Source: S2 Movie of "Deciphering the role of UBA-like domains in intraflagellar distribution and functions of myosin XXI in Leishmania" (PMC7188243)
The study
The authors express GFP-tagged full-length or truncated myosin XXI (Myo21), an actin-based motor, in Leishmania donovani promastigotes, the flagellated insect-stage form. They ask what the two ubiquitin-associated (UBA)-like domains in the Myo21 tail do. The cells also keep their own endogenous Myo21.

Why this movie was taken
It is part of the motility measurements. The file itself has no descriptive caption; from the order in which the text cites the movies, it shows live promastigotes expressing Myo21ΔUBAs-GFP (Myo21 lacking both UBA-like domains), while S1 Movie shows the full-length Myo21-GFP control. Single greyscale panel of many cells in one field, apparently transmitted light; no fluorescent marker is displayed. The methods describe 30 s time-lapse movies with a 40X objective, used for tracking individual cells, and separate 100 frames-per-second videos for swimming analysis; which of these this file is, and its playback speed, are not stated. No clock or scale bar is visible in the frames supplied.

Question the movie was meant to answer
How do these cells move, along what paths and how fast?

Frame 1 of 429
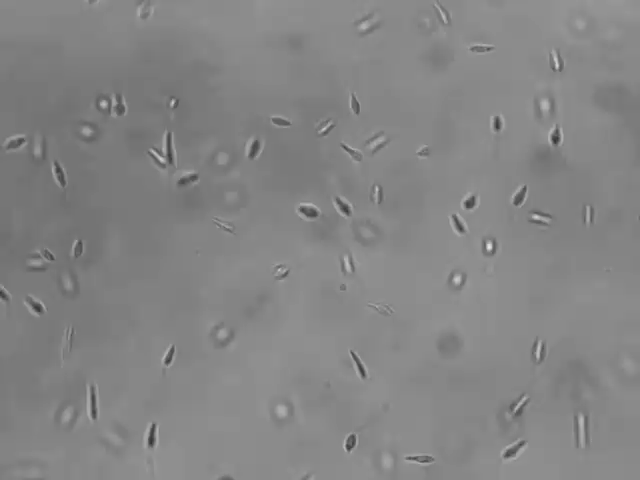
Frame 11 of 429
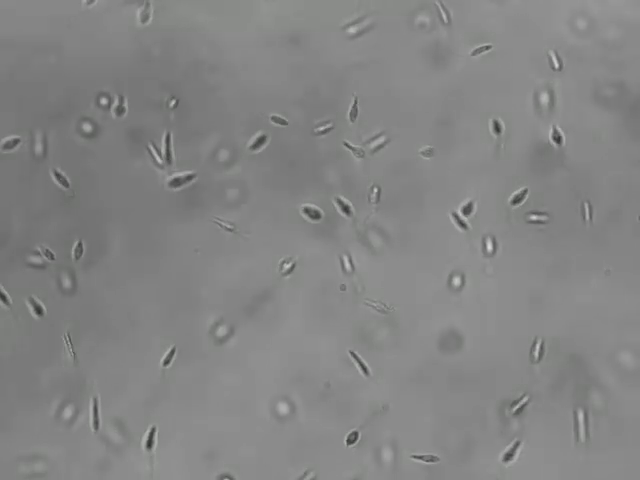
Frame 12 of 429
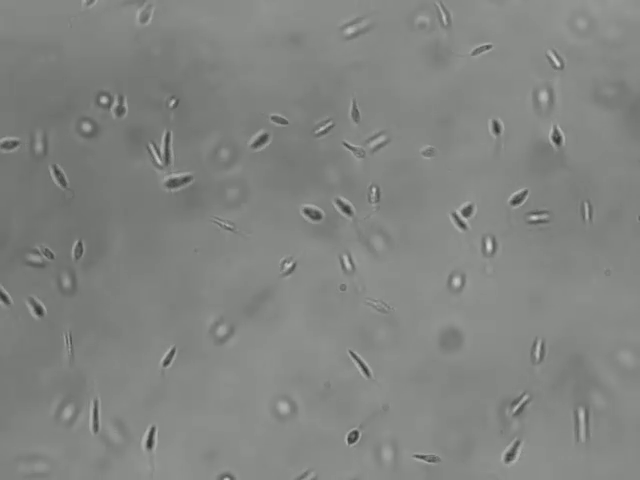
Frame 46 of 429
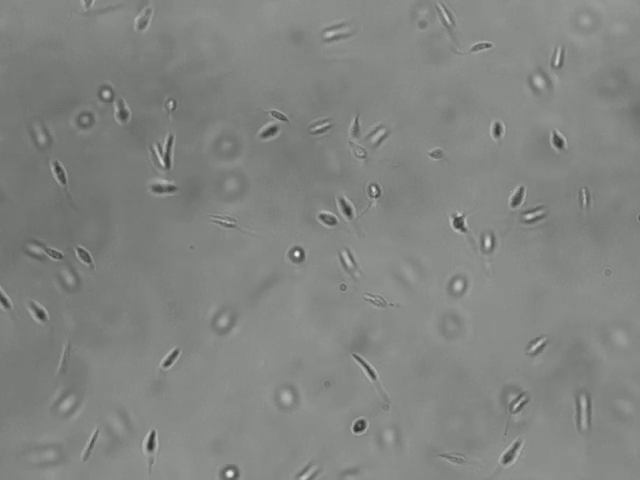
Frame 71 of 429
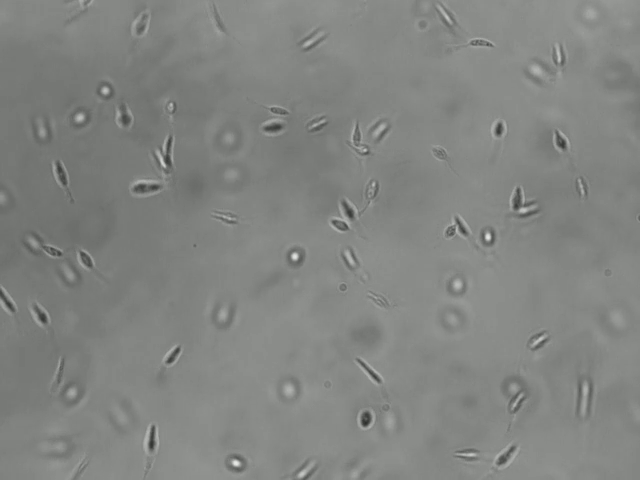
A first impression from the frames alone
Two promastigotes close on each other gradually and end joined near their flagellar ends. Seen: in the early frames the bodies lie about two body lengths apart, and both flagella point into the same small region. The gap then narrows through frames 98, 196 and 274. The bodies touch or overlap from about frame 298-306 and stay together at a similar angle to 429, shifting slightly as a unit. From about 306 two fine filaments leave the junction in different directions, as if both anterior ends lie there. The long cell moves a little toward the oval one, against the upper-edge drift of the blurred cells, so that drift alone does not explain the approach. Established: cultured Leishmania can form rosettes with flagella pointing inward. Inference: this could be flagellar entanglement or adhesion, or the start of a small cluster. The speck between the cells belongs to the optics and is not an anchor. Overlap at different depths is not excluded.

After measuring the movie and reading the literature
Two slow parasites cross paths; joining not shown
In one pair of slow Leishmania cells, both move towards the same spot and overlap in the image for the last 130 or so frames, but no test here shows that they are joined, and two similar pairs in other movies simply slid past each other.

The tests that would decide this, depth in 3D and pulling the pair apart, cannot be run on this movie, and the coupling test that could be run is too weak. So whether the two cells are joined cannot be told. What follows concerns one pair in one movie.

Leishmania promastigotes swim with the flagellum in front. A long slender cell and a short oval cell start about 78 px apart with flagella pointing into the same small region. Their distance falls to 22.6 px by frame 301, quickly and then with a plateau. Drift does not do this: the optical speck stays put, the cells move in different directions, and the median long track moves about 9 px per 300 frames. The oval travels within 8 degrees of its early flagellum and the long cell within 36 degrees of its own, so ordinary swimming could bring them together.

Outlines touch at about frames 295-300. Afterwards the oval slides on over the long cell's front third, to 10.7 px at frame 428. Averaged frames show two filaments crossing openly beyond the junction, one in line with the long cell and one near the oval's axis. A rosette would gather flagella at one centre.

Some measurements go the other way. The angle between the cells stays near 90 degrees. In the last 60 frames both shift right by 7-8 px, against 1.4 px for other cells, while moving in opposite directions vertically. Tracking the ends without the fit gives the same picture, and shows the long cell advancing along its own axis, which independent swimming would also give. This was the only 1 of 29 trackable close pairs to approach by more than 30 px, though it was picked for that. Long close passes are more common in S2 than in the other movies, which fits stickiness as well as slowness.

The other movies favour crossing. In S1 two cells meet, form a V, slide past each other and part. In S3 another pair does the same. That is 2 of 2 pairs followed. S2 cells move about three times more slowly in pixels, so a crossing would take longer and the movie ends first.

I commit to chance crossing seen in projection, perhaps with grazing contact (about 75%). Loose adhesion or tangling is about 20%. I label the joined look an artefact of projection, but that is inferred. The passages and motility figures of the source paper report speed only. As it stands this is ordinary and of low interest.

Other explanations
1. Loose adhesion or flagellar tangling, about 20%. For: persistent overlap, kept axis angle, shared rightward shift of 7-8 px in 368-428. Against: opposite y motion, sliding by about 11 px, filaments that cross and diverge, 2 of 2 followed look-alike pairs in other movies part. A slippery link is not excluded.
2. Start of a rosette, about 4%. For: inward flagella in rosettes are established knowledge (no paper opened here showed it). Against: filaments pass beyond the junction; no third cell joins.
3. Mating or fusion, under 1%. Nothing seen that overlap does not explain.
4. Drift or fixed optics as cause of approach: rejected.
5. One dividing cell: rejected; bodies start 78 px apart.

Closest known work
Nearest opened: PMC9144296 (passages read). It cites T. brucei flagellar membrane fusion with protein exchange and calls cell-to-cell communication underexplored in Leishmania. Same: two cells meeting by flagella. Differs: fusion is not shown here. Nothing is left as new beyond one undecided pair.
PMC7188243 (source, passages and figures read): same movie; slow swimming only.
PMC9024700 (passages read): names interactions between parasites, including mating, and host attachment as flagellar roles; no such pair.
PMC8794473 (passages read): in vitro hybridization; no pairing by video in the passages.
PMC8238501 (passages read): 3D tracking of single L. mexicana; the method that would settle depth.
PMC9965022 (opened): no match for rosette, aggregat or clump.
PMC7595685, PMC6333917 (openings only): flagellar beat and boundary swimming.

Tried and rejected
Drift and optics: rejected. Whole-frame phase correlation: unreliable over long lags; 166 of 428 steps are near-duplicates, so single-frame steps were not used. Halo width as depth gauge: the oval's rises from about 81 to 150-190, but other cells change too. Step correlation: underpowered even with a positive control; the end-point version gave x r=-0.30, y r=+0.07, n=12, so the sign in x depends on the method. Close-pair durations of 60 frames or more: 30 of 74 in S2, 7 of 61 in S1, 23 of 116 in S3, 10 of 74 in S4; higher in S2, which goes with adhesion as well as with slow swimming, and includes split outlines, so not decisive. Equal-length comparison: only 1 pair in S1, S3 and S4 together. Searches on rosettes, attachment, mating and Myo21 clumping gave no direct match.

